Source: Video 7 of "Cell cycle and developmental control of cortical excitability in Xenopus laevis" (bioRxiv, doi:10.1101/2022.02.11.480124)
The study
The authors film and quantify cortical excitability, the ability of the cell cortex to generate traveling waves of F-actin, in X. laevis oocytes, activated oocytes and early embryos.

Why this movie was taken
It is a processed view of a recording of an activated oocyte (matured with progesterone, then activated with the calcium ionophore ionomycin; such cells cycle but do not undergo cytokinesis). The cell expresses GFP-UtrCH (F-actin probe) and mCh-EMTB (microtubule probe). Left panel: change in GFP-UtrCH signal at each pixel compared with 60 seconds earlier; blue is net increase, orange is net decrease, so colour shows change and not the amount of F-actin. Right panel: mCh-EMTB in grayscale, same cell. Cortical microtubules serve as the cell cycle marker: from earlier work, they are present at the cortex in interphase and withdraw from it in M-phase. Swept-field confocal, 60X objective, maximum intensity projections. Clock in min:sec, 00:00 to 26:55, about 5 s per frame (worked out from the clock and frame count). Scale bar 20 µm.

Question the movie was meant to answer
How do the areas of net F-actin gain and net F-actin loss compare over time, and is there any relation to cell cycle state as read from the microtubules?

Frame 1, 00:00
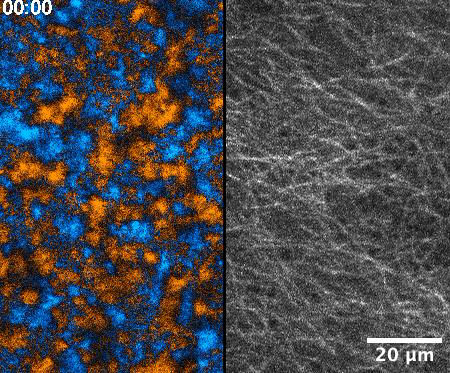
The cortex of this activated oocyte is in an interphase-like state: long, crossing microtubules labelled by mCh-EMTB run through the whole field, and earlier work places microtubules here in interphase and away from the cortex in M-phase. Ionomycin mimics the calcium rise of fertilization, so the cell leaves meiotic arrest and its cell cycle machinery oscillates, but it never divides, leaving one continuous cortex to watch.

Beneath the membrane, actin filaments constantly assemble and disassemble. In related frog and starfish cells, active Rho promotes its own activation and drives actin assembly, while F-actin recruits the Rho inhibitor RGA-3/4; this fast positive and delayed negative feedback makes the cortex excitable and lets waves travel. Rho is not imaged here.

GFP-UtrCH binds F-actin, and its 60-second difference shows where filaments were gained or lost. Already the cortex is turning over actin locally: irregular patches of gain, several micrometres across, lie among similar patches of loss, with neither clearly dominating. So F-actin is probably near balance overall, although one frame cannot show whether the patches travel. The test is whether that balance holds or shifts as the microtubules report the cell's passage into and out of M-phase.

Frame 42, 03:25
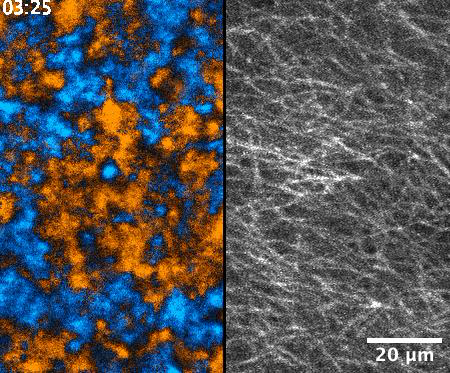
The cortex stays interphase-like while its actin turnover becomes more coordinated over distance. The mCh-EMTB network does not withdraw; the microtubules keep crossing the field, and a few gather into brighter bundles near its middle, so the cell shows no sign of M-phase entry.

Meanwhile, gains and losses of F-actin become stronger and merge. By 03:25, a zone of mostly net loss some 40 µm across, dotted with small sites of gain, lies between bands of gain. Neighbouring patches of cortex are probably now assembling and disassembling filaments more nearly in step, as expected if local activation spreads sideways before inhibition catches up. The pattern rearranges within about half a minute, and some cortex that was losing actin at 00:35 is gaining it by 01:10, so these are transient bouts, though I cannot follow a continuous wavefront. Balance is not exact: around 01:30 to 02:00 loss covers roughly one and a half times the area of gain, yet by 03:25 the two are again nearly equal, so an interphase cortex can lean one way for a minute and recover.

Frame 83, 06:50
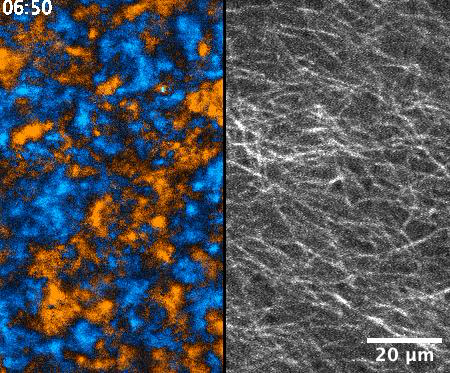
The cell remains in an interphase-like state, and its cortex keeps cycling F-actin without a lasting shift toward net assembly or loss. Much of the broad loss zone seen at 03:25 was regaining filaments by 04:00, while a neighbouring stretch that had been gaining switched to loss. This local reversal fits an excitable cortex, in which an assembly bout probably recruits its own inhibition, then disassembles and recovers.

Through 06:50, mostly smaller patches keep replacing one another. The balance sways: loss leads modestly around 06:00 to 06:15, and by 06:50 gain covers roughly one and a half times the area of loss, a swing much like the one I saw toward loss around 01:30. The long-range coordination I suggested earlier was therefore a passing episode, not a trend.

The mCh-EMTB network still spans the cortex, but some microtubules now stand out as longer, brighter strands with darker gaps between them. They are probably bundling or rearranging; without clear withdrawal, this is not evidence of M-phase entry. So actin patterns can reorganise repeatedly within one apparent cell cycle state.

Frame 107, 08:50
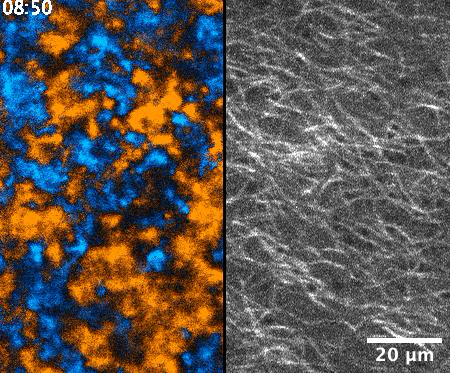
The cortex is again switching F-actin over tens of micrometres, so the coordination at 03:25 now looks like an intermittent behaviour rather than the single passing episode I described. After a weaker, more fragmented phase around 07:50, with loss somewhat ahead, assembly strengthens. At 08:10 a curved band of gain partly encircles a small core of loss, and gain spreads through nearby cortex. By 08:30 that gain is breaking into narrower bands, and by 08:50 much of the same region is losing filaments across some 35–40 µm. Assembly probably excited neighbouring cortex, then brought in its own inhibitor; a rim of gain around loss would suit a wave with disassembly behind its front, though I cannot follow that rim outward.

Loss looks modestly ahead at 08:50, mostly because of this zone. Microtubules remain throughout the cortex, so it still reads as interphase, but many now appear shorter and more curved. They may be buckling, depolymerising or beginning to leave the cortex; only later withdrawal would point to M-phase.

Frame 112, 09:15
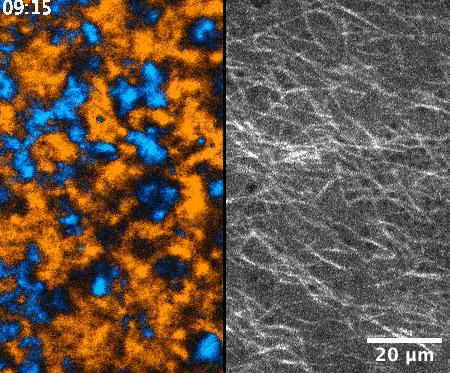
The cortex has tipped toward net F-actin loss over most of the field, the clearest break so far from near balance. Loss advances through formerly gaining cortex over about 25 s, first merging in one half and then spreading through the rest. By 09:15, gain survives mainly as compact islands, several of them intense, so local assembly continues while disassembly probably outpaces it elsewhere. One island strengthens beside a hooked band of loss, as expected if excitation enters recovered cortex while inhibition acts next door.

Because 09:15 is compared with 08:15, when gain was spreading, part of this deficit may be that burst ending. A cell-cycle-driven fall in F-actin is another possibility, and a slight focus change could mimic some of it.

The mCh-EMTB network looks somewhat sparser, with wider gaps, but long microtubules still cross the cortex. That may be early thinning; it does not yet establish M-phase entry. Whether loss persists beyond one assembly–disassembly bout will help separate these explanations.

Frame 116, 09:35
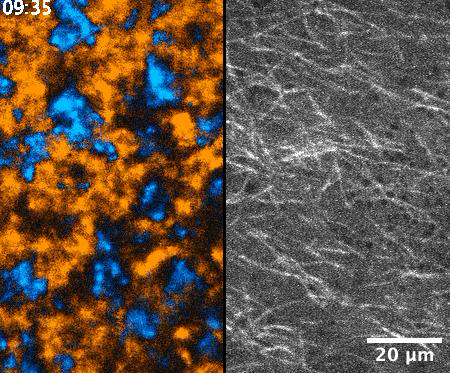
The cortex stays loss-dominated, while F-actin assembly persists in isolated foci. Near the upper edge a new focus strengthens, and in the cluster below it gain creeps a few micrometres into a round patch and a strip that had been losing filaments. There, excitation is probably entering recovered cortex. Meanwhile a strong central island fades to near balance within 20 s without passing into marked loss, so its assembly bout has probably ended. In the lower half, some loss gives way to little net change, and new gain foci appear, so the deficit is easing locally.

Persistence for 20 s does not yet distinguish a sustained fall in F-actin from the end of the earlier burst: with a 60-second comparison, one fall can linger as loss for up to a minute.

The mCh-EMTB network still looks thinner than earlier, with fewer continuous long strands, but central bundles and many microtubules remain. Early withdrawal is possible; M-phase is not established.

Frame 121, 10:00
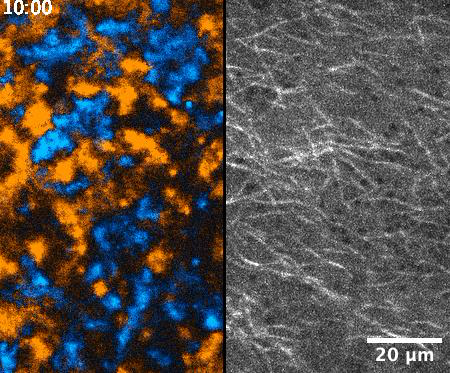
The cortex is starting to climb out of its loss-dominated phase as F-actin assembly spreads from the surviving foci, though loss still leads at 10:00, by roughly four parts to three. The compact focus in the upper part of the field widens to roughly 15 µm, gaining filaments where they were being lost, and its neighbour extends into a band. Lower down, much loss fades and an elongated strip of gain forms. Excitation is probably spreading through recovered cortex. In the central cluster, strong gain shifts to one flank while its older part weakens, suggesting local propagation as inhibition catches up behind.

The steep deficit lasted about a minute, so the fall was a limited episode. Its end does not prove recovery, however: 10:00 is compared with 09:00, when loss was already under way, so total F-actin is probably still low. Much cortex now shows little change, as expected if it has lost its filaments and not yet rebuilt them.

The microtubule network is clearly thinning: a central bundle and scattered long strands persist, but by now about half the fine mesh seen at 08:00 has gone, while the remaining strands stay sharp. Net actin loss therefore coincides with the start of microtubule withdrawal, which makes early M-phase entry a real candidate for both.

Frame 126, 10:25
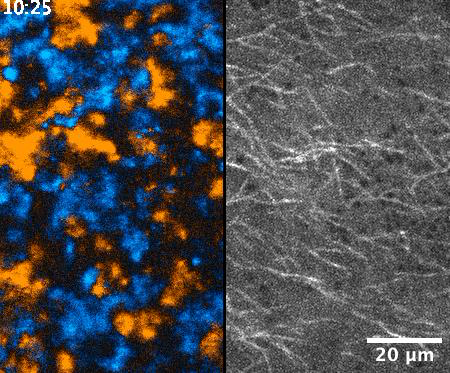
Cortical assembly now outpaces loss in area over much of the field, reversing the imbalance of 09:15 to 09:35. Gain spreads through the upper cortex and fills the middle, where diffuse loss fades, while strong loss contracts into separate islands. Because those islands are intense and 10:25 is compared with 09:25, inside the deficit, the larger area of gain need not mean that the cortex has regained its F-actin. In the undifferenced recording of this field (Supplemental Movie 6), overall UtrCH brightness is still about 40% below its level near 08:00, so rebuilding has barely begun.

In the central cluster, one gain zone narrows to a strip and shifts a few micrometres into cortex that had been losing filaments, while loss strengthens on its trailing side. This is the clearest wave-like movement so far: excitation probably recruits fresh cortex as inhibition ends assembly behind. A neighbouring gain patch simply fades.

Some long microtubules and the central bundle persist, but the mesh between them keeps thinning. Local assembly bouts thus stay vigorous while the cortex is already losing microtubules, probably on its way into M-phase.

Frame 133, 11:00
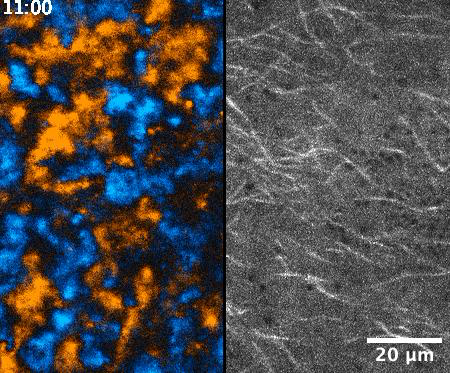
The cortex swings back from the lead of gain at 10:25 to near balance, perhaps with loss slightly ahead, as recently assembled F-actin is dismantled. From about 10:40, loss spreads through upper cortex that had been gaining, and in the central cluster it swallows the narrow gain strip, merging into a zone about 20 µm across. Next to it, a strong gain patch shifts roughly 5 µm away while loss fills in behind, a second wave-like movement. On the zone's opposite side, cortex that was losing filaments at 10:25 is gaining them by 11:00, and a compact focus strengthens below. Excitation probably moves into recovered cortex while inhibition ends assembly behind it.

The central microtubule bundle breaks into shorter, dimmer pieces after 10:40, and the surrounding mesh is sparser still, with well under half of the strands present at 08:00. Bundle turnover could explain the breakage, but the steady thinning since about 08:30 points to withdrawal. The cell is probably entering M-phase, while its actin bouts remain nearly as strong as before.

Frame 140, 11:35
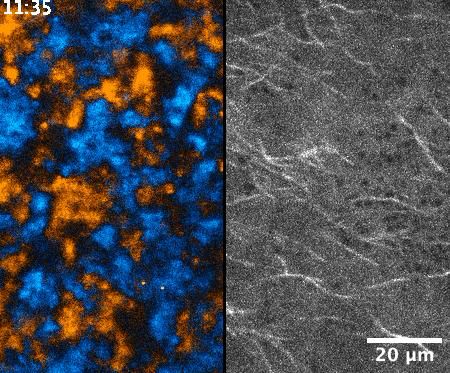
The cortex regains F-actin where it was losing it, so by 11:35 gain covers clearly more area than loss, by roughly five parts to three. The broad upper loss zone shrinks to islands as assembly resumes. In the central cluster, loss narrows to a strip and shifts several micrometres toward the patch that had been gaining, part of which now loses filaments, while gain grows to roughly 15 µm across behind the strip. That order suggests a disassembly front followed by a new assembly bout in cortex released from inhibition. Below it, a thin strip of loss widens into a zone about 15 µm across, and the neighbouring compact gain focus fades toward balance. Bouts therefore remain staggered between neighbours.

The central microtubule bundle brightens again around 11:20 to 11:25, so its fragmentation looks like remodelling of one bundle. The mesh around it tells a different story: it keeps thinning, most plainly in the upper cortex, until only a minority of strands remains. Withdrawal is thus well advanced although actin bouts are still strong, so the two do not respond to M-phase entry in step.

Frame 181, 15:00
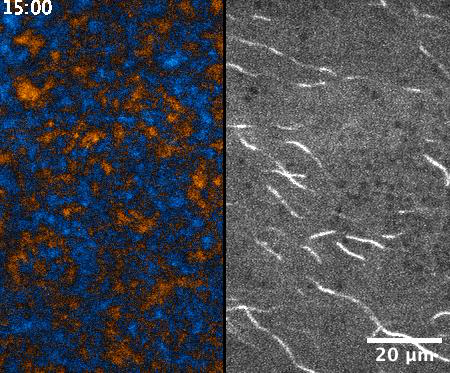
The cortex enters a quiet state, but assembly and disassembly do not fade together. Loss shrinks first: from about 11:40 gain covers two to three times as much area as loss, and this lead lasts to 15:00 while both weaken. Patches give way to a diffuse, low net gain with faint speckle, so the cortex is probably refilling with F-actin that turns over less, as local bouts stop dismantling it. A rise in unbound probe or a small focus shift could add to this uniform gain. Strong bouts continue through 12:10, then fade somewhat earlier in the lower half by 12:45 to 13:20, while the upper half still makes broad patches; by 14:30 both are weak.

Over the same minutes the last of the fine microtubule mesh disappears, leaving isolated, mostly short bundles that brighten by 15:00. The bundles stay sharp, which argues against defocus. Withdrawal followed by lost excitability points to M-phase, probably through high Cdk1 activity: in starfish oocytes, keeping Cdk1 active stops such waves and inhibiting it starts them [PMC8484676], and in frog embryos wave amplitude reaches its minimum midway through mitosis [PMC10918254]. The staggered quieting could reflect a mitotic signal crossing the cortex, but Cdk1 is not imaged and the bundles have not left.

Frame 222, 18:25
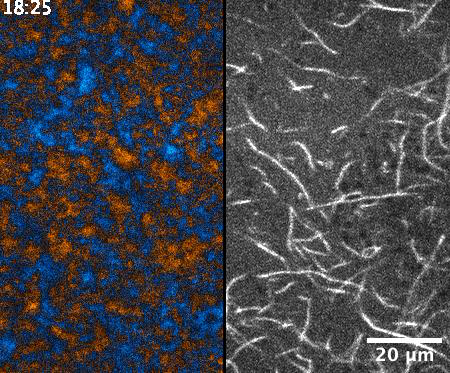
The cortex is rebuilding its microtubules while F-actin turnover stays weak, so the cell is probably leaving M-phase with excitability only starting to return at the end. The network stays near its sparsest until about 15:35, when a few bright bundles dominate. From 16:10 to 16:40 short, curved microtubules appear along the lower edge and thicken into a mesh by 17:50. By 18:25 new strands also fill the middle and one side of the upper cortex, leaving the rest sparse. Falling Cdk1 activity probably lets microtubules grow back. The lower half also quieted slightly first, so this order fits a mitotic state crossing the cortex, though it does not show one. Some bundles persisted throughout, so withdrawal was incomplete.

F-actin differences remain small and scattered, but not evenly split. Gain and loss are nearly equal around 16:10 to 16:40; from about 17:00 to 18:10, gain covers roughly two to four times the area of loss, so the cortex probably keeps adding F-actin diffusely during the quiet phase. By 18:25 loss is returning and a few stronger patches appear, probably the first, weak recovery of local bouts. The lower cortex, where microtubules returned first, is no further ahead. Microtubule return therefore does not restart strong actin bouts at once.

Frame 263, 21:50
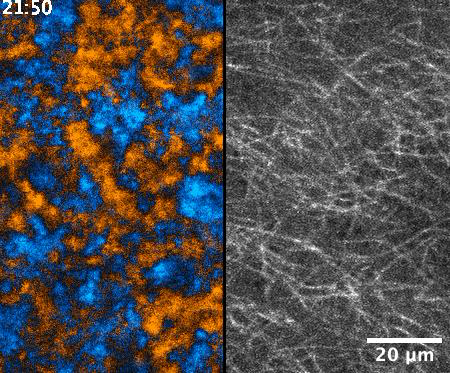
The cell is back in an interphase-like state and its cortex has regained strong F-actin bouts. Recovery is gradual: turnover is only a little above its quiet level from 18:30 to 19:00, then larger patches of gain and loss appear by 19:35, most clearly in the upper half and along one flank. By 20:10 they are strong across the field, and at 21:50 some span 10–25 µm.

As bouts return, disassembly leads. Loss overtakes gain at about 19:10 and covers up to twice its area around 19:30 to 19:50, then about one and a third times at 21:30, the reverse of the quiet phase. The renewed bouts are probably carving gaps in the F-actin that accumulated while turnover was low. Cell cycle state thus affects both the vigour of turnover and, during the transitions, its net direction; a shift in probe or focus could contribute to a uniform bias.

A fine microtubule mesh fills the cortex by about 20:10 to 20:40, while most bright M-phase bundles fade, perhaps because they disperse or the EMTB probe spreads over more microtubules. Actin bouts thus return some two to three minutes after the network regrows. Falling Cdk1 probably permits both, with excitability needing longer. Actin recovery shows no clear lower-first order, which weakens my idea of a mitotic state crossing this field.

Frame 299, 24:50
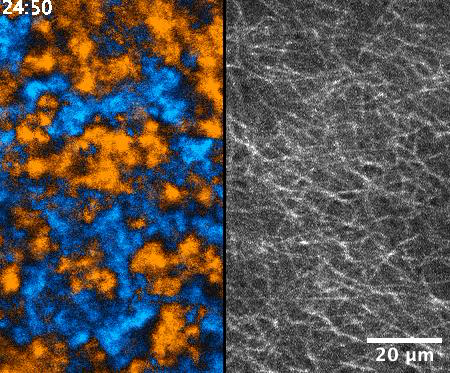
The cell stays in interphase, and its cortex turns F-actin over vigorously, so recovery from the quiet M-phase-like state has held. Bouts continue throughout, slightly more diffuse around 23:20, then form stronger, more sharply bounded zones from 23:50. In the upper half at 24:20, broad loss borders a zone of gain; by 24:50 much of that gaining cortex is losing filaments, while part of the losing cortex is gaining them as a band some 40 µm long. Each patch has probably been excited, inhibited and released in turn. The gain zone could have travelled about 10 µm, or neighbouring patches could have reversed in place; I cannot follow a continuous front.

The lead of loss seen as bouts returned has mostly closed: the areas are nearly equal around 22:30, loss moves ahead again around 24:00, by roughly four parts to three, and they are close at 24:50. With turnover fully restored, net direction therefore only fluctuates. The microtubule mesh also becomes more even, filling formerly sparse upper cortex as some longer bundles disperse, with no sign of renewed withdrawal.

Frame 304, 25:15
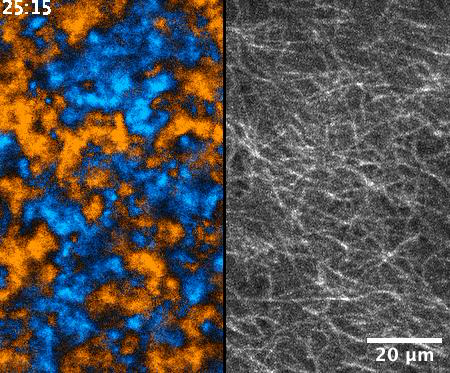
The interphase cortex is starting a new assembly bout over cortex that was recently losing F-actin. The long band of gain is joined, from about 25:00, by separate patches of gain farther up. The loss between them fades, and by 25:15 they form one zone about 35–40 µm across. Excitation is therefore probably starting at several sites in recovered cortex and merging, rather than only sweeping out from the band. Part of this gain may be refilling, since the comparison point, 24:15, fell near broad loss there.

Below the band, loss narrows to an arch as its far side returns toward balance, with some gain. A lobe of gain pushes several micrometres into its flank, a short wave-like advance, but much of the shared border stays put. So local spread and in-place reversal probably both contribute.

Loss strengthens along one flank, and gain and loss stay roughly matched. The microtubule mesh persists, showing no M-phase entry.

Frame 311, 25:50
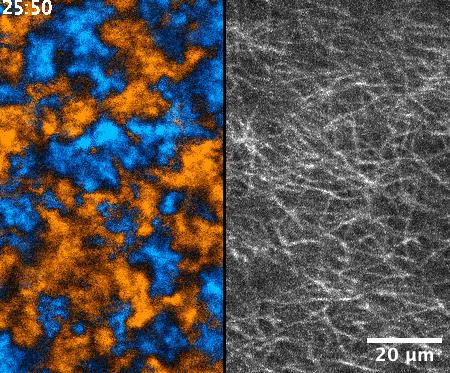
Neighbouring parts of the interphase cortex are swapping roles: cortex that had been losing F-actin now assembles it, while recently assembling cortex disassembles. The loss arch does not simply yield to gain from above. Diffuse gain first strengthens on its far side by 25:25, the arch thins and breaks up, and by 25:40 this gain has joined the lobe above into a zone roughly 40 µm wide. Excitation has probably entered cortex released from inhibition from two sides, so the border that looked stationary at 25:15 was temporary.

Above, loss splits the large gain zone and by 25:50 occupies part of its former strong band, probably as inhibition ends that bout. In the lower half, scattered gain gives way to broad, diffuse loss, while a separate gain patch strengthens beside it. Loss leads overall by roughly four parts to three from 25:40 to 25:50, a swing like that around 24:00. The microtubule mesh still spans the cortex, so this reorganisation needs no M-phase entry.

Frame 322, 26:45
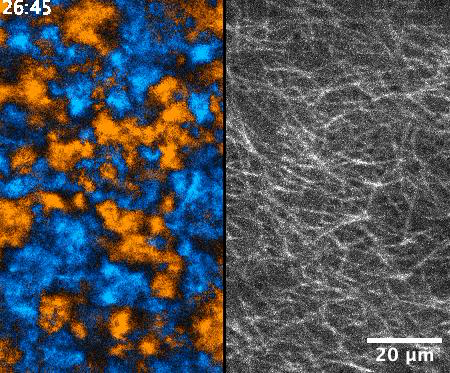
The interphase cortex goes through another half-cycle of F-actin turnover: areas that were assembling now disassemble, and the reverse. The 40 µm gain zone shrinks from about 26:00, and by 26:20 diffuse loss crosses much of it. From the cortex above, a slanting strip of loss extends several micrometres into the same zone, while gain appears in patches behind it, as expected if inhibition follows excitation and then releases the cortex. In the lower half, broad loss breaks up by 26:10 to 26:25, and diffuse gain replaces most of it by 26:45.

Some reversal after a minute is built in, because 26:45 is compared with 25:45, so a peak then reads as loss now. But over the last five minutes patches also tend to return to the same state after about 90 s, which the comparison alone would not produce. So each patch probably completes a cycle of assembly and disassembly in roughly a minute and a half.

Gain now covers half again as much area as loss, reversing the deficit at 25:50. The microtubule mesh persists, so vigorous turnover again coincides with interphase, with net direction swinging back and forth from one half-cycle to the next.

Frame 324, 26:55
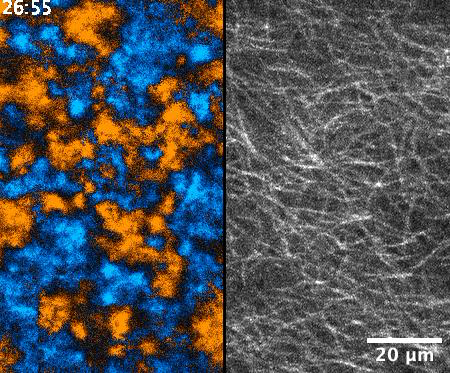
The interphase cortex holds nearly the same pattern of F-actin assembly and disassembly over these last 10 s, as expected if a patch needs about 90 s for a full cycle. Most borders between gain and loss stay put. In the upper cortex, neighbouring gain foci blend into a more continuous zone about 15–20 µm across, while a compact focus just below weakens toward balance. Excitation is probably spreading locally as another bout ends, but 10 s is too short to show a travelling front. Gain still covers clearly more area than loss, about 42% against 30% of the field, and the microtubule mesh persists.

Across the recording, turnover is strong with a full microtubule network and weak after it thins, with actin trailing the microtubules by some two to three minutes. Direction also shifts with the cycle: loss leads as microtubules begin to withdraw around 09:15, gain leads through most of the quiet phase, and loss leads as bouts return. Within interphase the balance only swings back and forth. Cell cycle state, probably through Cdk1, therefore seems to set both the vigour of turnover and the slow drift of cortical F-actin, though this movie shows only one such quiet phase.

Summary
The activated oocyte cycles without dividing, and its cortex probably builds and removes F-actin through an excitable circuit: in related cells, self-activating Rho drives assembly and F-actin recruits the Rho inhibitor RGA-3/4 [PMC9206115]. Neither was imaged. In interphase, under a full microtubule mesh, bouts of gain and loss alternate locally and can reach tens of micrometres by 03:25. From about 08:30 microtubules thin steadily, and half the mesh is gone near 10:00. As thinning begins, loss sweeps most of the field, peaking around 09:20. Bouts then continue, and near 10:25 and 11:00 gain strips shift into cortex that had been losing filaments, with loss behind.

From about 11:40 loss fades faster than gain, and by 14:30 turnover is weak beside a few bright bundles, consistent with M-phase. Microtubules regrow from about 16:10, strong bouts return between 19:35 and 20:10, and both persist to 26:55. In late interphase a patch cycles in roughly 90 s. Cdk1 probably drives the slow modulation.

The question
Areas of gain and loss are close only on average. In interphase they sway in opposite directions, typically by up to two to one, and recover within a minute or two. Around the M-phase the imbalance is larger and ordered. Loss covers about four times the area of gain at 09:20, as microtubules begin to leave. Gain leads two- to threefold from about 11:40 to 15:30, is matched by loss around 16:30, and leads again until about 18:30. Loss leads from about 19:10 to 21:50 as bouts return. So cell cycle state relates to both the vigour of turnover and its net direction. The relation is not simply "full mesh, strong actin": bouts are strong with sparse microtubules at 11:35 and weak during regrowth at 18:25. The movie shows one quiet phase, microtubules never leave completely, and 60-second differences do not report total F-actin. A whole-field change in probe or focus could shift the balance too.

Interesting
1. Actin excitability lags the microtubules by some two to three minutes at both ends: microtubules are half gone near 09:55 and half restored near 17:40, actin turnover near 12:35 and 20:35, and the 60-second comparison explains only about half a minute. The two may respond to different Cdk1 thresholds, or Rho circuit components may need time to recover. I am fairly confident of the lag, but not its cause. Test it with a Cdk activity sensor, graded Cdk1 inhibition, and nocodazole to ask whether microtubules matter directly.

2. The sweep of loss around 09:20 is a lasting fall, not one burst ending. In the undifferenced recording of this field (Supplemental Movie 6, a minute ahead on its clock), UtrCH brightness drops about 40% between 08:00 and 10:00, stays low to about 11:00, regains its earlier level near 14:00 and goes on rising into the quiet phase. Bright patches survive while the cortex between them darkens, which argues against refocusing. M-phase entry may first shut down assembly across much of the cortex, then let stable F-actin accumulate as bouts stop removing it. Confidence is good for the fall, moderate for the cell cycle link and low for the mechanism. Measure UtrCH against a membrane marker, alongside active Rho, over several cycles.

3. Bright microtubule bundles survive the quiet phase. They may be stabilised, or EMTB, itself a microtubule-binding probe, may protect or preferentially mark them. Survival is clear; the cause is uncertain. Compare lower EMTB levels, labelled tubulin, and staining for acetylated tubulin in fixed cells.

